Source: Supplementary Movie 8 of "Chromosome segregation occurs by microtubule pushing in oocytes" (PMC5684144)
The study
The authors use live imaging, electron tomography, laser ablation and genetic perturbations in Caenorhabditis elegans oocytes to ask which parts of the meiotic spindle, which forms without centrosomes, move chromosomes apart in anaphase.

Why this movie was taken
It tests proteins known from the mitotic central spindle (the microtubules between separating chromosomes). Three fertilized oocytes, dissected from the worm, are filmed around anaphase I and stacked vertically: control (top); bmk-1 deletion mutant, lacking kinesin-5/Eg5 (middle); RNAi depletion of both spd-1 (the microtubule bundler PRC1) and zen-4 (kinesin-6/MKLP1) (bottom). Green is GFP::α-tubulin (microtubules); magenta is mCherry::H2B (histone, chromosomes). Spinning-disk confocal; each frame is a maximum projection of 4 z-sections 2 µm apart, every 20 s. The printed clock runs from -60 to 400 s, with 0 at anaphase onset. Scale bar 5 µm.

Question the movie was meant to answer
Does loss of these proteins change the spindle or the movement of chromosomes in anaphase I, and if so how and when, compared with control?

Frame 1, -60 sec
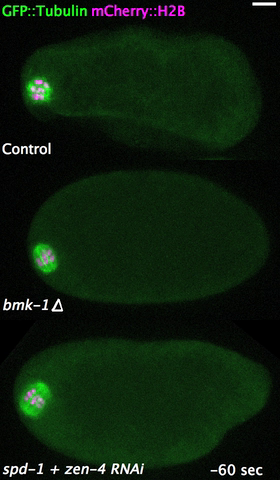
Each fertilized oocyte is in meiosis I, with a small spindle that sorts homologous chromosomes, keeping one set and discarding the other into a polar body. C. elegans oocytes lack centrosomes, so motors and bundling proteins organise microtubules around six bivalents. These chromosomes are holocentric, and other work shows microtubules running along their sides as well as meeting their ends. In anaphase the spindle shortens, chromosomes begin to part, and microtubules then fill and lengthen the gap between them. The experiment asks whether this needs BMK-1, a kinesin-5 that can crosslink and slide antiparallel microtubules, or SPD-1 and ZEN-4, which organise the mitotic central spindle.

One minute before anaphase onset, all three oocytes have built a compact spindle close to the cortex at one end of the cell, and no homologs have clearly separated. Tubulin surrounds discrete H2B-marked bivalents. In the bmk-1 mutant, the bivalents lie across the middle of an oval spindle, with microtubule bundles passing between them and its long axis roughly along the nearby cortex. Neither perturbation has therefore prevented spindle assembly or grossly disrupted chromosome alignment. The control's different chromosome arrangement probably reflects viewing angle, since spindles tilt differently within the projection.

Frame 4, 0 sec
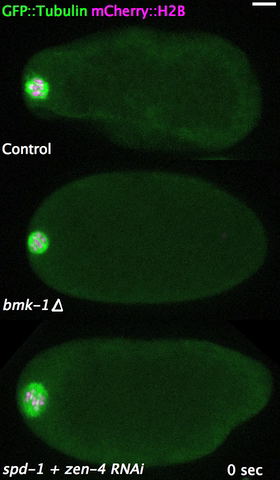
The spindles are entering anaphase by contracting before they pull homologs far apart. This is clear in the bmk-1 mutant, whose oval spindle shortens over the minute from about 6.7 to 5.1 µm, becomes nearly round and moves along the cortex to the tip of the oocyte. Contraction is milder elsewhere: the longer spd-1 + zen-4 spindle goes from about 8.2 to 7.7 µm while turning slightly, and the control, seen closer to end-on, hardly changes in outline. In other work, APC/C activation triggers this shortening, and dynein then moves one pole to the cortex (PMC10775986). Rotation out of the imaging plane could therefore account for part of the rounding.

At anaphase onset, H2B marks more crowded, less orderly chromosomes within dense tubulin, but no oocyte yet shows a clear gap between two sets. Separase is probably only now freeing the homologs. BMK-1 is evidently not needed for preanaphase compaction, and the test of chromosome separation is still to come.

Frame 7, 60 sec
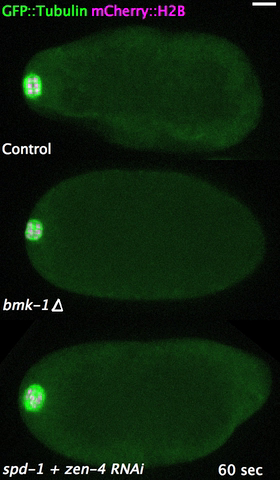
The control and bmk-1 oocytes are now parting their homologs within spindles that remain short. In both, the crowded chromosomes resolve over the minute into two H2B-marked rows, one nearer the cortex and one facing the cytoplasm, only about 1.5 µm apart. The control spindle meanwhile narrows pole to pole and presses against the cortex, so this first separation cannot come from spindle elongation. The chromosomes are probably moving through the existing microtubule array toward its poles, though early pushing between the sets is not excluded. The rows lie roughly along the cortex, setting the outer one up for the polar body.

BMK-1 is therefore not required to start segregation or orient its axis. The spd-1 + zen-4 spindle, slow to shorten earlier, now clearly contracts, but its chromosomes remain less clearly sorted into two rows. A tilted view or slight delay could explain that, so it is not yet evidence of a segregation defect.

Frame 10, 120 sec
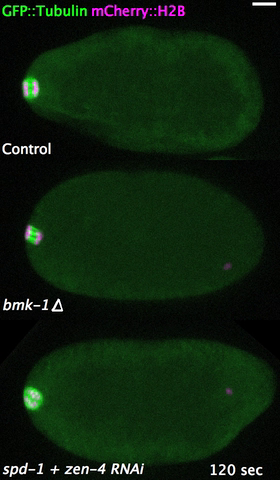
The control and bmk-1 oocytes are shifting from an enclosed microtubule array to one concentrated between the homologs. In the control, the H2B-marked rows move from about 1.5 to 2 µm apart while the whole spindle stays about as short, so the chromosomes approach its ends before it elongates. Tubulin becomes prominent in the widening gap and thins outside the rows. This probably reflects polar microtubule loss together with central assembly or bundling, which could let growing or sliding microtubules push the sets apart.

The bmk-1 mutant builds the same array, with its rows at least as far apart and its axis slightly tilted, so kinesin-5 is dispensable through this transition. The spd-1 + zen-4 spindle shrinks and rounds, but its chromosomes still lack two clear rows; delay and viewing angle remain possible.

The distant H2B spot in both perturbed oocytes is probably sperm chromatin, not a lost chromosome. Its several-micrometre drift in the RNAi oocyte suggests cytoplasmic streaming.

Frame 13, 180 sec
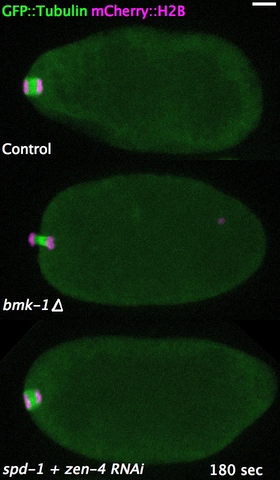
The oocytes are passing from moving homologs to the spindle ends into elongating the spindle, and the bmk-1 mutant leads. In control, the H2B-marked rows go from about 2 to 2.7 µm apart, but overall spindle length barely changes, near 3.5 µm. By the end they sit at the ends of a tubulin block with little signal outside, so lengthening is only starting. With so little polymer beyond the rows, later separation is more likely to come from outward pushing between them than from polar pulling.

The bmk-1 rows go from about 2.3 to 3.9 µm apart and the whole spindle lengthens to about 5 µm, so kinesin-5 is not needed to drive elongation. Four control oocytes in the paper's movies, including this one, are only 2.5–2.7 µm apart at this time. BMK-1 may act as a brake, as reported in C. elegans mitosis, but one oocyte cannot show that. Its central array narrows to a column, and the oocyte surface draws back around it, leaving the outer set protruding.

The spd-1 + zen-4 oocyte shows two rows by 140 s, about 2 µm apart, reaching 2.4 µm by 180 s with tubulin between them. The earlier crowded chromosomes were therefore probably a spindle seen nearly end-on, not failed segregation.

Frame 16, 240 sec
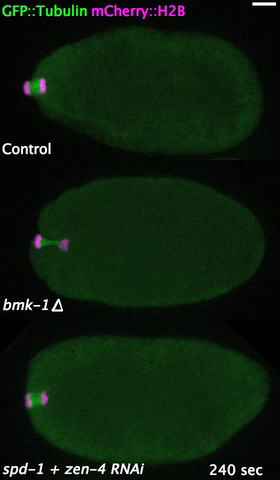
All three oocytes are now elongating their spindles, so neither kinesin-5 nor the SPD-1/ZEN-4 pair is needed to sustain separation. The H2B-marked sets go from about 2.7 to 3.4 µm apart in control, 3.9 to 5.5 in bmk-1, and 2.4 to 3.4 in spd-1 + zen-4, each still joined by tubulin. The bmk-1 sets part at about 1.6 µm per minute, above the 0.7–1.1 of the paper's four control oocytes. The RNAi oocyte, at about 1.0, stays within that range, assuming depletion was effective. The tubulin between the sets dims as the gap grows, suggesting that microtubules slide apart or disassemble faster than new polymer fills the space.

The bmk-1 array narrows to a thin waist while the cortex beside it folds inward, consistent with an actomyosin ring squeezing the spindle. By 240 s that cortex has bulged back out around the outer set, so the protrusion was a transient cortical retraction rather than clear polar body formation. Control shows a similar retraction now, leaving its outer set protruding; the RNAi oocyte only flattens there.

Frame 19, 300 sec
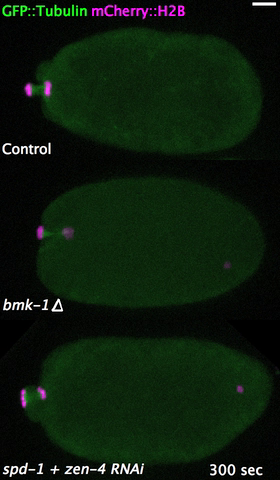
The oocytes are moving from spindle elongation toward polar body extrusion, as the cortex remodels around a thinning central array. The control's H2B-marked sets separate from about 3.4 to 4 µm, and those in spd-1 + zen-4 from 3.4 to 4.1 µm, so the double depletion still keeps pace. The bmk-1 sets reach about 6.2 µm at 260–280 s, then appear only 5.5 µm apart at 300 s. Its inner set has by then turned from a plate into a broad, dim patch, so tilting out of the imaging plane probably explains the drop better than shortening does.

The bmk-1 cytoplasm swells into lobes on both sides of the spindle, leaving the outer set in the cleft between them, then sinks back so that this set protrudes again. In the RNAi oocyte, cytoplasm bulges outward around the spindle, enclosing the outer set while the inner set sits at the bulge's base. A smaller bulge rises beside the control spindle, whose outer set stays beyond the main surface. Such bulges probably form as actomyosin contraction drives cytoplasm through weaker cortex. SPD-1 and ZEN-4 are thus probably not needed to begin this outpocketing, but no sealed polar body is visible yet; in other work, loss of the ZEN-4 complex gives oversized contractile rings and failed extrusion (PMC7571700).

Tubulin fades in all three gaps, and in bmk-1 remains mainly near the outer set, consistent with spindle disassembly.

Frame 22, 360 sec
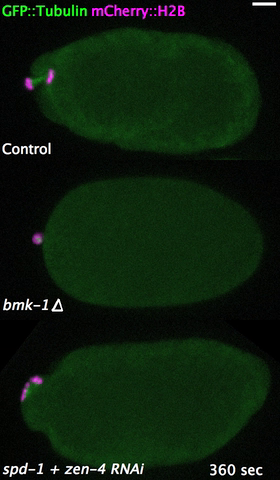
The oocytes are now in late anaphase, and the spindles are being tilted or bent as the cortex changes shape. In control, the H2B-marked sets go from about 4 to 4.7 µm apart, still joined by a narrow tubulin bundle, as cytoplasm bulges up around the tilting spindle. The outer set sits at the bulge's edge, but its base remains wide open, so no polar body has sealed.

The bmk-1 oocyte now has a smooth, rounded end with its outer set, and a trace of tubulin, in a small body just outside: probably a polar body. Its inner set was still visible at 340 s, so it has most likely left the imaged depth rather than been lost. The sets look closer together at 320 s, when both look round rather than plate-like, which suggests tilting.

In the spd-1 + zen-4 oocyte, the inner set swings to the cortex, leaving both sets along the edge of a broad, open bulge with tubulin curving beneath them. Their spacing dips to about 3.2 µm, then recovers to 3.7 µm. Each chromosome plate began nearly at right angles to the line joining them, but the outer plate now lies within about 25° of it and the inner at about 60°. A spindle that only rotated would keep its plates square, so this one has bent. In other work, spindles lacking both BMK-1 and SPD-1 bend under myosin-driven force while those lacking SPD-1 alone stay straight (PMC10775986), so the cause here is uncertain. In control, the inner plate also tilts, to about 57°, but the outer stays square.

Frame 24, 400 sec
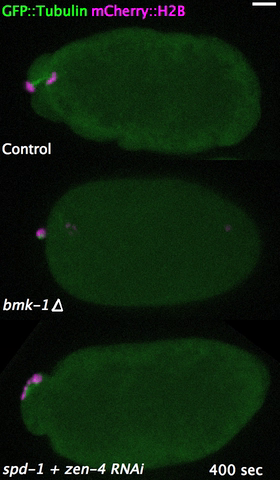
The three oocytes have done most of their chromosome movement and now differ mainly in how far they have got with expelling a set. In control, the H2B-marked sets are about 4.7–4.9 µm apart and joined by a thin tubulin bundle, so elongation has slowed, though the turning inner set makes a true plateau uncertain. Cytoplasm rises further on both sides of the spindle, but its base stays wide and no polar body seals.

The bmk-1 inner set reappears at 380 s as faint, separate chromosomes beneath the cortex, 5 to 6 µm from the outer set. This supports the earlier reading that it had left focus. The outer set and residual tubulin remain in the small external body, so a mutant lacking kinesin-5 can segregate homologs and probably extrude a polar body.

In the spd-1 + zen-4 oocyte, both sets stay along the bulge's edge, about 3.7 µm apart, with H2B almost continuous between them. Both plates now lie within about 25° of the line joining them, so their ends nearly meet; the bend alone could close most of the gap, though lagging chromatin is not excluded. No polar body forms by the end, but neither does this control's. Three controls in the paper's other movies do have their outer set outside a rounded oocyte by about 400 s, so this control may be slow, and an extrusion defect is unproven.

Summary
C. elegans oocytes segregate meiosis I homologs with a small acentrosomal spindle, which changes how it works during anaphase. At -60 s, all three oocytes hold bivalents within a compact spindle near the cortex. The spindles then shorten, and by 60 s the homologs in control and bmk-1 form two rows about 1.5 µm apart inside still-short spindles. The double-RNAi oocyte shows two rows by 140 s, probably because its spindle was first seen nearly end-on.

By 120–180 s, microtubules lie mainly between the homologs with little tubulin outside them. Spindle elongation then carries the sets apart, clearly by 180 s in bmk-1 and by 240 s in the other two. Pushing from the centre fits this better than pulling from the poles. At 300 s the sets are about 4 µm apart in control and 4.1 µm in spd-1 + zen-4, while bmk-1 has already peaked near 6.2 µm at 260–280 s. The central tubulin thins, and the cortex retracts or flattens around the spindle, then bulges. By 400 s, bmk-1 has probably extruded a polar body; the other two retain wide-open bulges, and the spd-1 + zen-4 spindle has bent.

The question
Loss of BMK-1, or depletion of SPD-1 and ZEN-4, does not prevent spindle shortening, homolog separation, central array formation or elongation. The frames at 60, 180 and 240 s show this best. The double-RNAi oocyte matches controls from 180 to 300 s. The bmk-1 homologs move faster once elongation starts, reaching about 3.9 µm at 180 s and 5.5 µm at 240 s, against 2.5–2.7 and 3.4–3.6 µm in the paper's four control oocytes. Differences in spindle shape and cortex appear later (300–400 s).

The movie answers the question partly. It clearly shows that segregation can proceed, but with one oocyte per condition, tilted views and no measure of depletion, it cannot establish rate changes or exclude residual SPD-1/ZEN-4. Nor can it rule out redundancy, and later work found it: losing both BMK-1 and SPD-1 speeds elongation and lets spindles bend or break, whereas losing either has little effect (PMC10775986).

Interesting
First, the bmk-1 homologs separate faster than in any of the four controls, though three of those eventually reach a similar 5.8–6.1 µm. Kinesin-5 may brake elongation, as reported in C. elegans mitosis. In later work, a partial bmk-1 deletion did not change meiotic speed significantly and a complete one raised it only slightly (PMC10775986), so much of this difference may be one oocyte's variation. Confidence is low; tracking many oocytes in 3D and marking central microtubules by photobleaching would test it.

Second, the cortex draws back around the spindle in bmk-1 (160–220 s) and control (240–300 s), exposing the outer set before cytoplasm bulges around it. Control oocytes in the paper's other movies do the same, so this is normal for these dissected oocytes. Actomyosin contraction may raise pressure and drive outflow through weaker cortex. The shape change is clear, its cause a guess; imaging membrane and myosin together, with acute myosin inhibition, would test it.

Third, the spd-1 + zen-4 spindle bends from 320 s: its chromosome plates turn from square across the spindle to lie along the bulge's edge, with nearly continuous H2B between them. Weak crosslinking or an oversized contractile ring could allow this, but control's inner plate also tilts, to a similar degree by 400 s. Confidence is high for the bend and low for its cause; single depletions, finer z-sections and longer filming of polar body fate would distinguish these.

